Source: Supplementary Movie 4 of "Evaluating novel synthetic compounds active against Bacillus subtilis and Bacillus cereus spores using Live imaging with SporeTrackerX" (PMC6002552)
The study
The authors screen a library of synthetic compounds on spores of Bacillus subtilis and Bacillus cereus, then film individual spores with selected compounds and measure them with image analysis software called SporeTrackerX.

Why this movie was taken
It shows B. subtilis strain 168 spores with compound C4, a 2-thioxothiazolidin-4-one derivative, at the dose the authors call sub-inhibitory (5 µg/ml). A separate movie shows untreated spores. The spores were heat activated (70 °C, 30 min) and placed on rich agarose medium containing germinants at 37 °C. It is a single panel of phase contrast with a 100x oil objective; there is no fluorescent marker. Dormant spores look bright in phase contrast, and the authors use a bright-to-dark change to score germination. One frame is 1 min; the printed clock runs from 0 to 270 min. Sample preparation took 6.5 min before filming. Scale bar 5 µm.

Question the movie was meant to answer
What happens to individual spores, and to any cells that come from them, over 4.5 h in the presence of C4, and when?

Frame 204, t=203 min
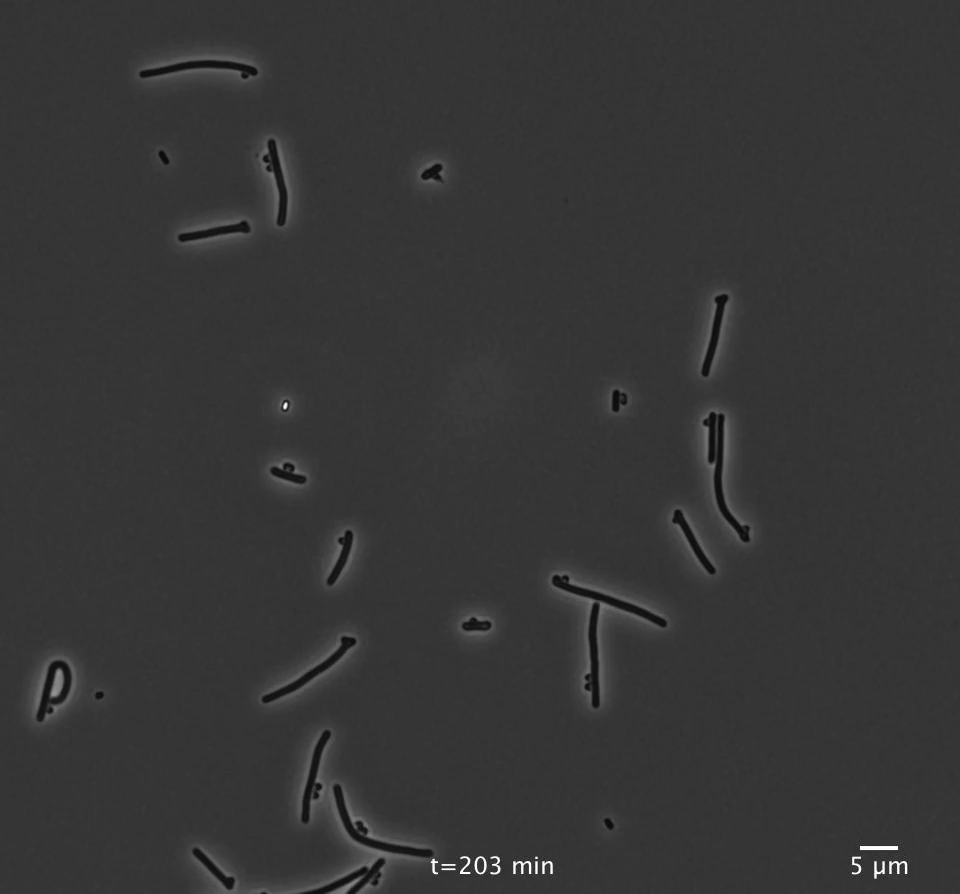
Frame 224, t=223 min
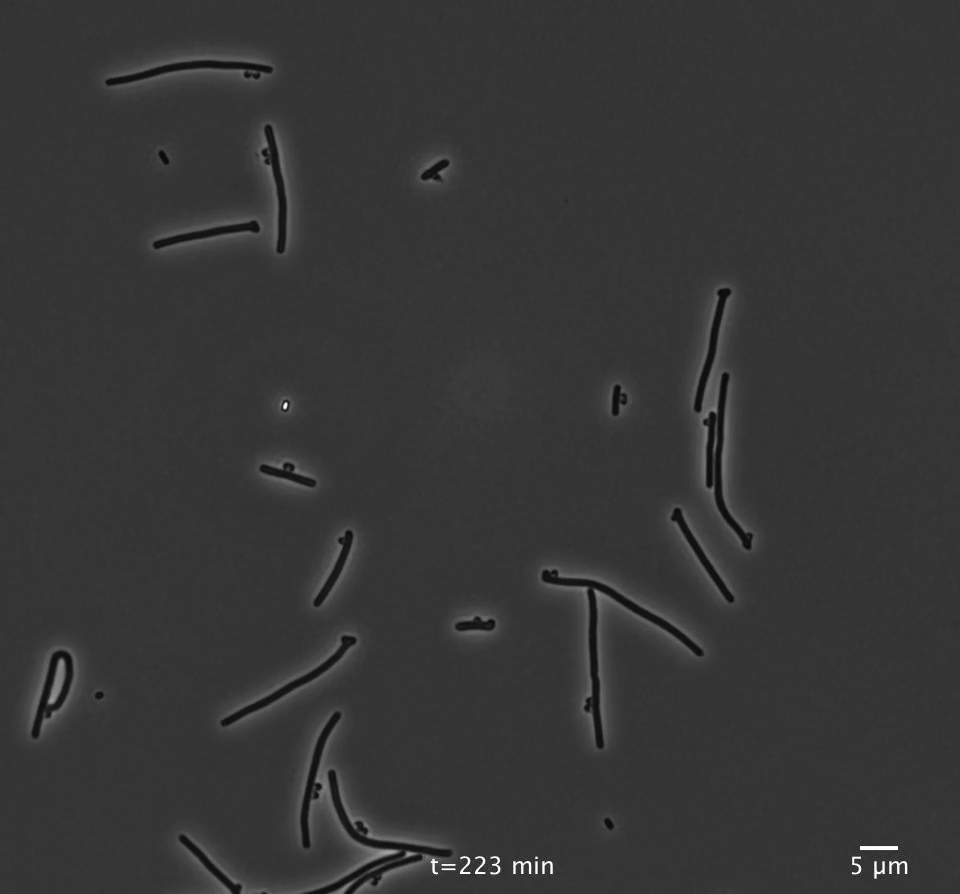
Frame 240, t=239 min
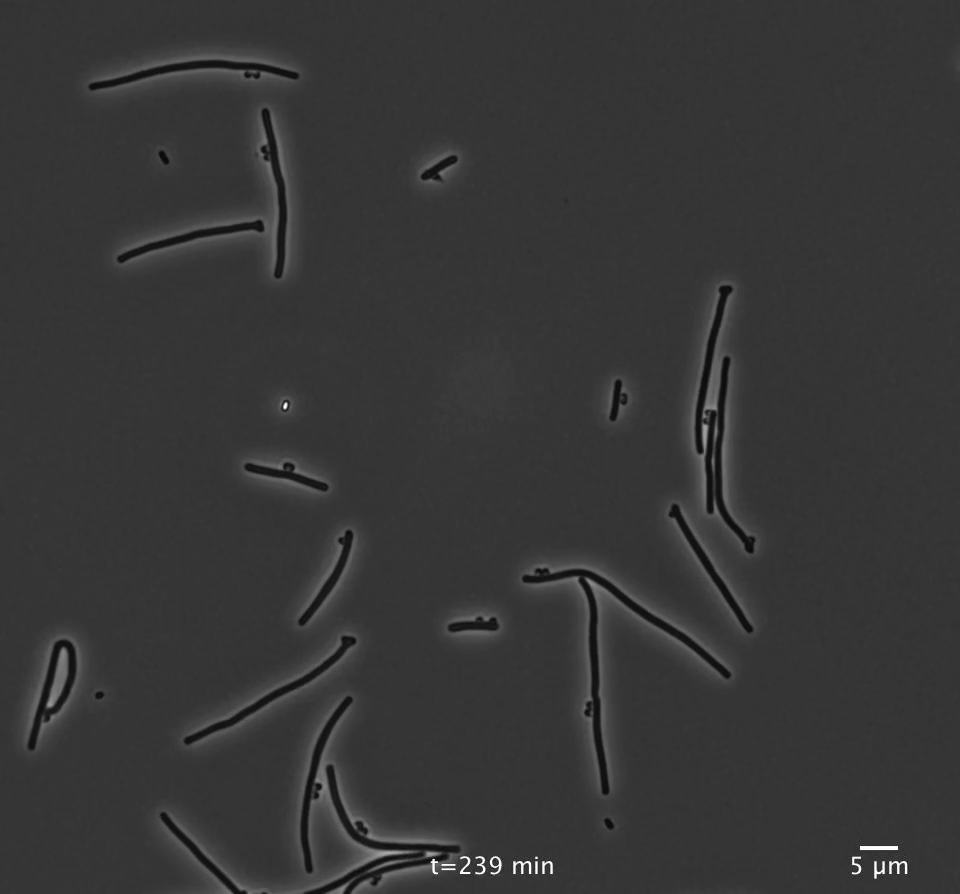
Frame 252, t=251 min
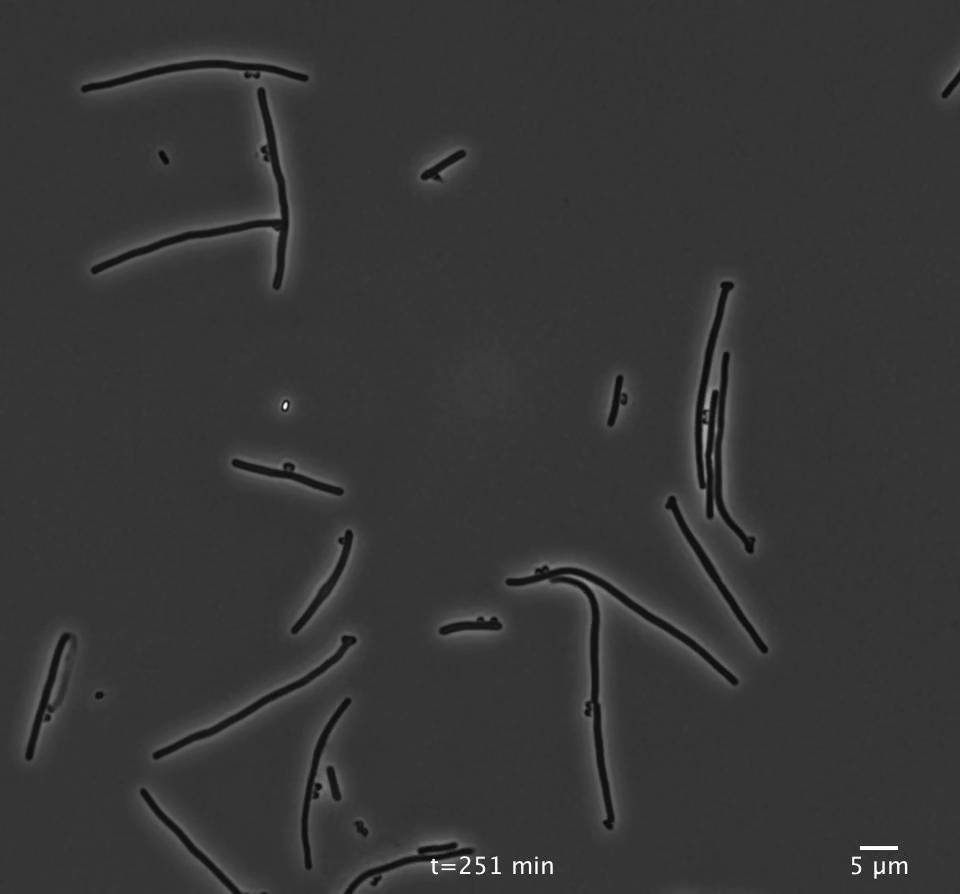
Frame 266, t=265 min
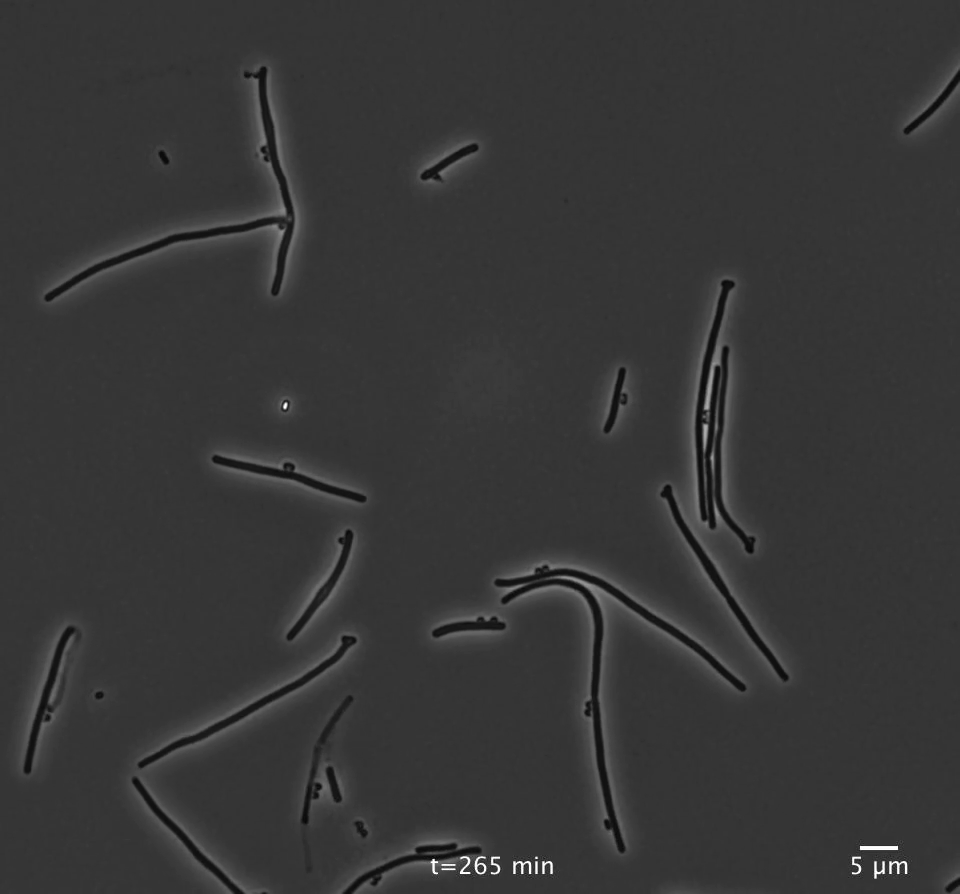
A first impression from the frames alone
At each T-contact the rod struck on its flank lyses, and the rod striking it does not lyse first. Seen: the bowed rod, struck from about 203 min, is lost at 267-268 min and its pusher survives. The upper chain, reached by the vertical rod's tip near 251 min, is lost at 261-263 min. The vertical rod, itself struck from about 240-247 min, turns grey from about 269 min on the upper side of roughly the contact point, while its striker stays dark. Rods lying side by side on the other side of the field also touch and survive. Inference: sideways load at one point may trip leakage or autolysin attack in cells already weakened on the C4 slide. Curvature alone is not enough, because the strongly curved pusher and one bent rod survive. Only three contacts exist and the delay ranges from about 10 to 65 min, so chance or shared age could explain it. Molecules released by a lysed neighbour are another possibility.

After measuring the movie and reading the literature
Rods hit on the side die first, unproven
In three of three end-to-side collisions between drug-treated Bacillus rods the rod hit on its side died first, but four other rods in the field died without that kind of hit from a neighbour and once age is allowed for the link with collision is too weak to claim.

The test this claim needs, age-matched struck and unstruck rods in replicate C4 movies, cannot be run here, and the nearest substitute gives a divided answer. On clock time, three losses fell in struck rods against 0.72 expected (P=0.004). When rods are compared at the same age since outgrowth, the expectation rises to 1.83 and P to 0.28. Both figures are post hoc, from three overlapping contacts.

What is seen: spores become rods that lengthen for about two and a half hours and then begin to lyse. In 3 of 3 named T-contacts the rod hit on its side went first. The bowed rod disappears at frames 268-269, the upper chain shrinks at 262 and is gone by 264, and the vertical rod pales at 270, with only two frames left to watch its striker.

The contact times needed correcting. The vertical tip was still about 2.4 um short of the upper chain at clock 251 and arrived at frames 260-262, so loss follows within two minutes. The other delays are about 20 and 63 minutes.

Seven of 21 rods lose cells, four outside the named pairs. The curved rod pales with its nearest neighbour at least 10 px away in the sampled frames. A loop rod loses the arm whose tip presses its own flank and keeps the struck arm. In the vertical rod the pale stretch ends about 5 um from the contact, beyond a dark segment. The struck rod was the longer in all three pairs.

Some measurements go against an age-only reading. Rods as old as 155-175 min that were not struck this way survive, and among the twelve longest rods 3 of 3 struck but 3 of 9 others are lost. Losses also follow one another locally, so factors from a lysed neighbour remain possible; no test of that was made.

In the other movies, C1 rods lose cells without contact and one untreated struck chain bends and divides. None offers a matched treated contact.

The paper reports C4 lysis about 2.5 h after bursting and illustrates it with the curved rod. Its other plots for this dose show outgrowth and timing, not lysis or contact.

Age- or length-dependent lysis with incidental collisions is the best reading, at about 60%. The struck-first order is real in these three pairs; that contact causes it is untested.

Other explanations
1. Flank load helps to trigger lysis in weakened cells: about 15%. For: 3 of 3, P=0.004 on clock time, upper chain coincident with arrival. Against: P=0.28 on age, no fixed delay, vertical rod pales about 5 um from the contact beyond a dark segment, loop shows the reverse. Origin of lysis in the bowed rod and upper chain cannot be resolved at 1 min.
2. Factors from a lysed neighbour: about 12%. For: L 245, then bottom rod 252 and curved rod about 254; upper chain 262-264, then vertical 270. Against: loop lyses first and alone; another bottom rod beside the lost one survives to 271; shared age predicts the same clustering; no statistical test was made.
3. Curvature: about 5%. For: curved, L and loop rods are bent. Against: pusher and right bent rod are strongly bent and survive. Curvature was not measured.
4. Pure chance among equally likely rods with no age effect: about 7%; 0.026 unadjusted.
5. Imaging artefact: below 1%; neighbours in the same frames are unchanged.

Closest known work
Nearest opened: PMC6002552 (source): same lysis and similar delay after bursting; contact not considered. What is left as new is only the 3 of 3 struck-first order, which is not established as an effect.
PMC10336097 (passages opened): B. subtilis with perturbed wall synthesis turns phase pale, linked to oxidative damage and lipid peroxidation; same kind of paling, different perturbation, no contact effect in the passages read.
PMC8372035 (passages opened): beta-lactam lysis of E. coli, model with turgor stretching dominating bending; Gram-negative, no neighbour contact in the passages read.
PMC4471898, PMC3879274 and PMC6533293, openings only: E. coli compression, E. coli filament bending, buckling B. subtilis chains; no drug-treated contact lysis seen there.
Seven searches gave no paper on flank-struck rods lysing first; a limited search.

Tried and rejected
My earlier argument that struck rods lysed no younger than others compared only rods that lysed; replaced by a log-rank test that counts survivors. Loss detector finds the visible C4 and C1 losses, but its 15 hits in the crowded untreated movie and 1 in C3 were not verified and are not used as lysis counts. The apparent C1 T-contact keeps a 10-19 px gap; rejected as a counterexample. Kymographs could not locate the start of lysis in the bowed rod or upper chain because nearly the whole unit goes in one frame. The gap in the bowed rod at 268 may be shrinkage from a surviving terminal cell; not used as origin. Edge rods have minimum lengths. Onset times are to 2 min and depend on one area threshold; the log-rank has 20 rods because one edge rod had no onset. L rod was not counted as struck; counting it would change the result and was not run.

